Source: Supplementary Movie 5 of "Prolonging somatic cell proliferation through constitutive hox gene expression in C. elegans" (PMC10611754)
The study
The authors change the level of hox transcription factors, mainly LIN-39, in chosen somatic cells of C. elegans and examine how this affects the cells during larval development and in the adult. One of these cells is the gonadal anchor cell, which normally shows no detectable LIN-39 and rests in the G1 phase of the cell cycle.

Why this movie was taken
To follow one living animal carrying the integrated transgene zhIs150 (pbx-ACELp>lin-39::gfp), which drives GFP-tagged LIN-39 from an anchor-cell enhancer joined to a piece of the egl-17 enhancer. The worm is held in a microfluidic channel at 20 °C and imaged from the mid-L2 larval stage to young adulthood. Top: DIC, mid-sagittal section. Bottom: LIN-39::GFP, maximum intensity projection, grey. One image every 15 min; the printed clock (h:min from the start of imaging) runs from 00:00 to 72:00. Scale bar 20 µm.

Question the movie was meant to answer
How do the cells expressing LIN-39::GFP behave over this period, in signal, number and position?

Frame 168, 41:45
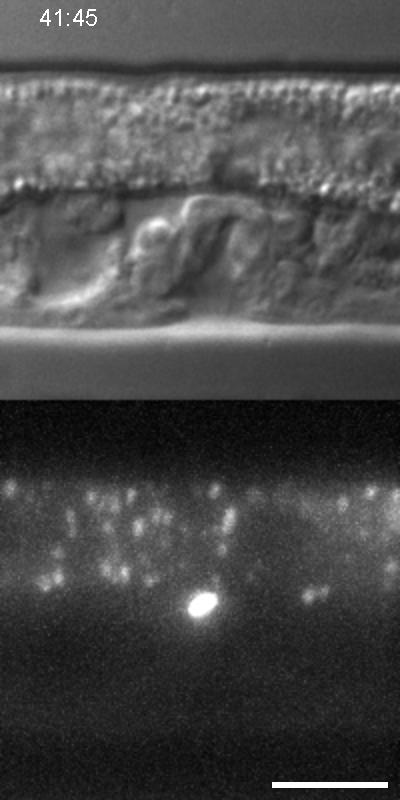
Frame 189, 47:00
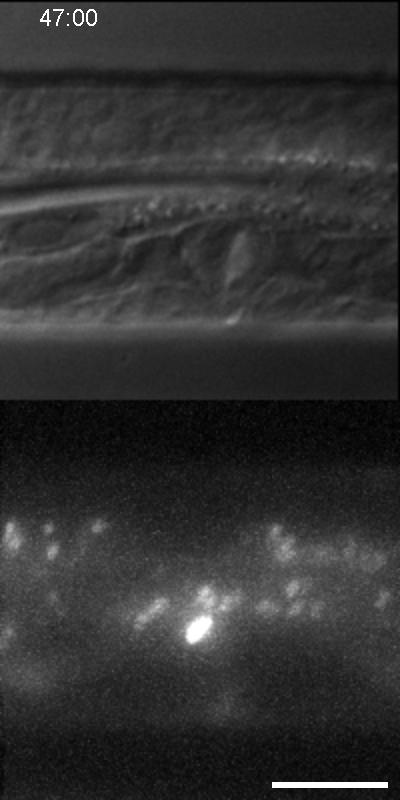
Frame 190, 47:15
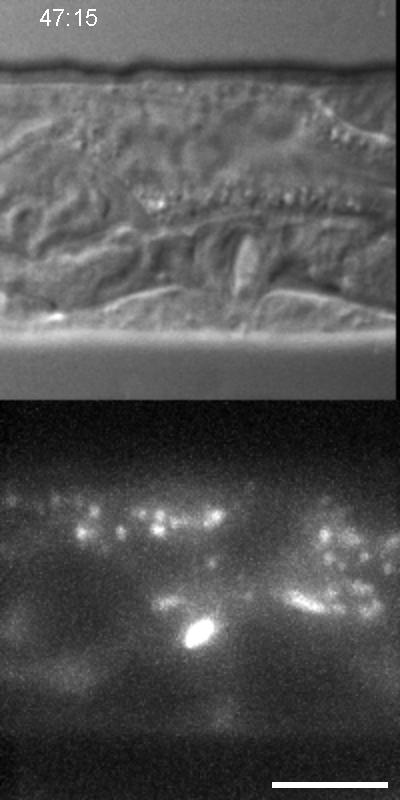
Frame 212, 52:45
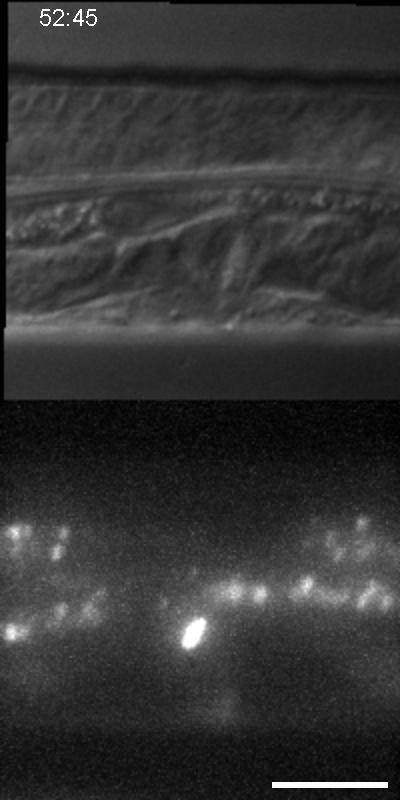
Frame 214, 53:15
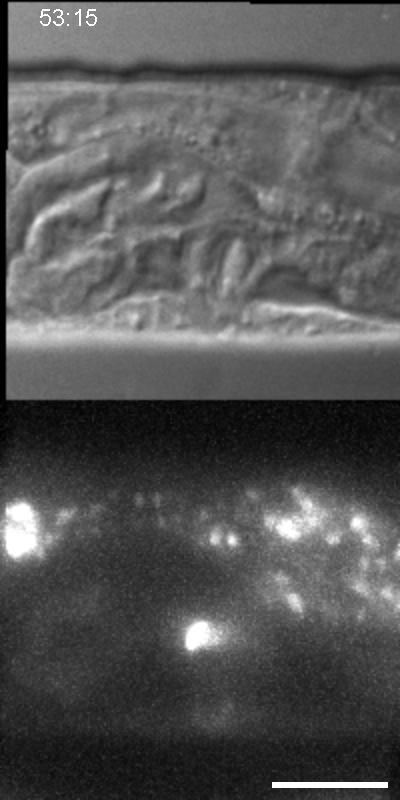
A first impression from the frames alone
The LIN-39-expressing AC nucleus never leaves the vulval apex and stays a discrete cell-like unit into egg-bearing adulthood. Frames: the labelled nucleus stays over or just beside the vulval apex from dome growth (37:00) through closure and uterine filling to 72:00, with no other uterine nuclei becoming strongly labelled. Established: the AC normally fuses with the uterine seam during L4 and clears the vulval opening. Inference: LIN-39 may delay or block fusion or displacement. Vulval induction and morphogenesis still proceed, so only later AC functions would be affected.

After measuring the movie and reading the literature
Anchor cell stays near vulva, but shifts, splits
In this one worm the LIN-39-labelled anchor cell stays at the junction of uterus and vulva until adulthood, but it moves about 6 µm to one side of the vulval opening, dims, and later often looks like two or more spots, and the paper already shows this animal and counts adults that keep such cells.

What cannot be tested comes first: this movie has only a nuclear marker, one animal and no control movie, so neither fusion of the anchor cell nor an effect of LIN-39 on it can be decided.

The anchor cell sits over the vulva in the larva and normally fuses with eight uterine cells in mid-L4 to form the utse, leaving a thin hymen. The first reader thought that this LIN-39-expressing cell never left the apex and stayed cell-like into adulthood.

Part holds. Labelled material stays over or just beside the apex to 72:00, and is one compact body in 13 of 13 frames just before 62:00. In 9 of 11 sampled frames after 57:00 no second strong nucleus lies further away; the other two match a second spot of the same body. Gut glow spoils this search in L4.

Two parts fail. The fixed screen position comes from registration on the cell. Against the DIC lumen the nucleus lies to the left in 38 of 38 frames from 44:15 to 53:30, by more than 4 µm in 36. In the next 13 frames the detector disagrees in most; crops suggest it caught another edge, so there the shift rests on eye reading. The body then drops 8-9 µm ventrally as eggs appear. Nor is it a constant unit: signal falls about two-fold by 62 h, then the label is 8 µm or longer in 24 of 40 frames and compact in 16 of 40, sometimes switching within 15 minutes.

The paper reports most of this. It describes this animal as dividing once in adulthood and arrows two nuclei at 63:00 and 71:30. It plots GFP retention in 26% of lin-39 adults against 4% of controls, proposes fusion as the cause of loss, and shows that aff-1 loss raises retention. A retained GFP spot in a control adult is also near the vulva. Figs. 4 and S9 cover larvae only.

Movie 4, the one comparable movie, does not repeat the persistence; in Movie 6, with fusion blocked, the cluster stays bright and compact. This animal matches neither.

A confined nucleus favours an unfused cell; dilution after fusion, with self-sustained expression, could look similar. A cytoplasmic anchor-cell marker, as in PMC8783044, would decide. As inference only, the adult division rests on spots that appear after dimming and change number reversibly, so a DNA marker would be worth adding. This is a mostly reported case.

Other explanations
These answer different questions and overlap, so they do not sum to 100%.
(a) Cell unfused, or fused late, in this animal for any reason: about 45%. For: one bright nucleus to 61:45; unfused cells persist in Movie 6. Against: signal falls about two-fold from 54 to 62 h, unlike Movie 6; no membrane marker.
(b) LIN-39 itself delays or blocks fusion: about 15%. For: 26% against 4% retention; egg-laying defect. Against: LIN-39::GFP sustains its own expression and could outlast NLS::GFP without altered fusion; 74% still lose GFP; aff-1 loss raises retention, so fusion still removes most; Movie 4 cells fade.
(c) The adult change at 62 h is a real division, as the paper says: about 50%. For: two nuclei arrowed in Fig. 5A; MCM-4 in 29% of one-day adults. Against: it follows steep dimming, no mitotic figure seen at 15 min sampling, and 16 of 40 later frames are compact again.
(d) Late spots are partly tissue glow, or one nucleus stretched by eggs and movement: about 40%. For: diffuse glow at the vulval stalk from about 45 h; the nls::gfp adult shows one bright and fainter spots. Against: no untransformed control.
(e) Registration artefact: explains the fixed screen position only.

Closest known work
Nearest: PMC10611754 (source, opened): same animal, same persistence, retention counted, loss attributed to fusion. Left as new: only the measured sideways shift, the dimming before the change at 62 h, and the reversible one-spot/two-spot appearance, all n = 1.
PMC3737176 (hda-1, opened at passages): in some hda-1-depleted animals the anchor cell "failed to migrate" and sits on the vulval apex; different gene, and here the cell does shift.
PMC8783044 (opened at passages): control time-lapse of fusion by diffusion of a cytoplasmic anchor-cell marker; the missing test.
PMC7544507 (opened at passages): fusion between L4.3 and L4.4 leaves a thin hymen.
PMC10328527 (opened at passages): anchor cell fuses with eight pi progeny into a nine-nucleus utse.
Sapir 2007 (aff-1) is cited in these; not opened.

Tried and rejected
Screen position as evidence of staying put: rejected, movie registered on the cell. Distant labelled nuclei in L4: unusable because of gut granules. Automatic lumen offset after 53:30: came out against the shift in 8 of 13 frames; traced by eye to a wrong edge, so that stretch rests on eye reading only. Brightness before about 61:45: saturated. Raw brightness between movies: display scaling differs.

